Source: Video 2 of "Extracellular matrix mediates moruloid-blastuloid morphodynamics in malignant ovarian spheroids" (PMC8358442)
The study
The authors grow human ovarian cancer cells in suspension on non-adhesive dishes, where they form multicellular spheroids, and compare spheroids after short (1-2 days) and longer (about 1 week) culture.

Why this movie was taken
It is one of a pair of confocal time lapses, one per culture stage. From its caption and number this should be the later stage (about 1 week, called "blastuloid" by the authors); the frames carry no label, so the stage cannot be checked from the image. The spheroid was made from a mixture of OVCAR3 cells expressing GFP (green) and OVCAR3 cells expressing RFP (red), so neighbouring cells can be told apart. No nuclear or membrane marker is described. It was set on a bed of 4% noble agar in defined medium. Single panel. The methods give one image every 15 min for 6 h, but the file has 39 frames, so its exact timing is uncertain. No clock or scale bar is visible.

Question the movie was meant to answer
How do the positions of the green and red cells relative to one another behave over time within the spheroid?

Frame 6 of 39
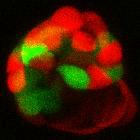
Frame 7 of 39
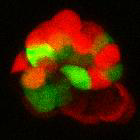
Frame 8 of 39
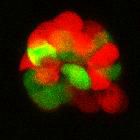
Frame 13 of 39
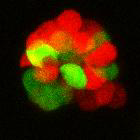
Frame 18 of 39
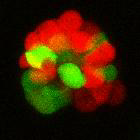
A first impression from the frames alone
Abrupt whole-cluster collapse that keeps neighbours in place and does not recover. Seen: the large lobe is half flattened at frame 7 and gone at frame 8. In the same two intervals cells on the opposite flank round up and move inward, yet the main GFP/RFP neighbour order survives and no lobe reopens by frame 39. The wall still looks continuous at frame 7, so no tear is visible where the shape changes most. Known: OVCAR3 blastuloids elsewhere collapse and refill. Inference: the effect on the far flank suggests that the lobes and interior spaces shared pressure or tension, and that junctions survived the event while sealing or pumping did not. A contraction wave or handling/light damage could also do this.

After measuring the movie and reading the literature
Hollow cancer cell ball suddenly deflates, neighbours stay put
One hollow ball of ovarian cancer cells lost most of its internal space within two frames while the five cells that could be tracked kept their order, a kind of collapse already known for these cells, and the paper's example of cells that do not move appears to show only frames after it.

First, what could not be tested. There is no lumen dye, no membrane marker and no z-stack, so fluid loss, cell contacts and cause are not shown. 

The collapse itself is real, in one spheroid. Between frames 6 and 8 the outline lost about 31% of its area, in two steps of 16-17% against a typical 0.5%. The loss is smaller, about 12%, when dim walls are left out. What vanished was interior: dim area fell from 5,298 to 1,324 px while bright cell area stayed at 7,520 to 7,528 px, or within -10% to +6% at other cut-offs. A focus shift alone fits this poorly. Thin stretched red walls give way to round cells and the opposite flank moves in.

Order holds as far as it was tested: 5 of 5 tracked GFP cells keep their angular order at all seven frames checked. This is a weak test, since most of them do not touch, no red lobe cell was tracked, the shrinkage is uneven and the central cell turns by about 37 degrees. The first reader missed a stage: the upper-right lobe deflates over frames 1-5 before the large one. That argues against one freely connected space; partial coupling cannot be tested.

No lobe reopens in this film. In the bright-field movies, one of four collapsed spheroids looked at stayed solid for about 70-80 frames and then refilled; the others began to refill sooner. So the delay here is slow but within range, and says little about sealing or pumping. Those movies also show that collapse can occur without fluorescence excitation, though light or handling may have triggered this one. The confocal moruloid film shows no such step, but it has no large lumen to lose.

The biology is known. The source paper reports lumen fluctuation. The nearest paper, PMC12590526, shows sharp collapse, fluorescein loss and flat-to-columnar cells in OVCAR3 blastuloids, then recovery. I infer fluid loss here from that likeness.

One point is less expected. Figure 2G uses this spheroid to show still cells, but its '0 h' image is already collapsed, like frames about 11-16, and '6 h' is like frame 39. The example leaves out the collapse. Mean pair-distance change is 3.6 px in that window and 14.1 px over the whole film. The paper's conclusion may stand, as the extra movement is mostly shrinkage; whether its graph used the same window is unknown.

Verdict: observation confirmed; interpretation partly supported; a known kind of event, with a small detail from one spheroid.

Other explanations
Focus or z shift alone: about 4%. Against: tracked cells persist, bright area roughly conserved, wall and opposite flank move in together. For: single plane; some out-of-plane motion likely. Laser or handling as trigger of a genuine deflation (not exclusive of the main reading): about 20%, untested, no low-light control. For: early in a confocal run; red later fades. Against: V4/V5 collapse in bright field; V1, the only other confocal film, does not change, but is lumen-free and so a weak control. Shared pressure between lobes, as the first reader inferred: about 25%, cannot be tested from one plane. Lobes did not empty together (frames 1-5, then 6-8), against one freely connected space; partial coupling, shared tension or general contraction remain. Failed sealing or pumping: about 15%, no direct evidence; slow refilling compared with 3 of 4 other spheroids is weakly for it, the V4 top-right spheroid is against it. Splice or different spheroid: about 1%; frame 7 is an intermediate with the same cells.

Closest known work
Nearest: PMC12590526 (opened): OVCAR3 blastuloids; sharp partial-to-complete collapse with progressive recovery, loss of luminal fluorescein, cells squamous when expanded and columnar when collapsed. Same cells and event; in the passages read there is no two-colour tracking of neighbours through a collapse, and 'locked in position' is cited from earlier work. Left as new: order of five cells through one collapse, staged lobes, and the choice of frames in Fig 2G. PMC8358442 (source, opened): lumen fluctuation and low cell movement as separate claims. PMC11949850 (opened): jammed blastuloids shrink the lumen under confinement and recover; forced, not spontaneous. PMC12238380 (opened): injection made the epiblast model collapse. PMC8460836 (opened): MDCK lumen shape and pressure; only pressure-driven rupture mentioned. PMC6993169 (not opened, abstract only): spontaneous blastocyst collapse.

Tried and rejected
Splice or duplicate frames: rejected (smallest frame difference 3.99). Threshold artefact: a drop remains at all five thresholds, but only about 12% at threshold 50. Focus change alone: rejected as main cause. Irreversibility as evidence of failed pumping: not supported. My own earlier wording that 31 frames without refilling is 'normal' is withdrawn: only 1 of 4 spheroids clearly did it. V5 middle segmentation failed and was not used; V5 left and V4 middle traces are unreliable in places and were checked by eye; V4 top right is cut by the crop edge. A check crashed and was rerun as a check. Not run: tracking of red cells, a contact-level neighbour test, registration to Fig 2G.

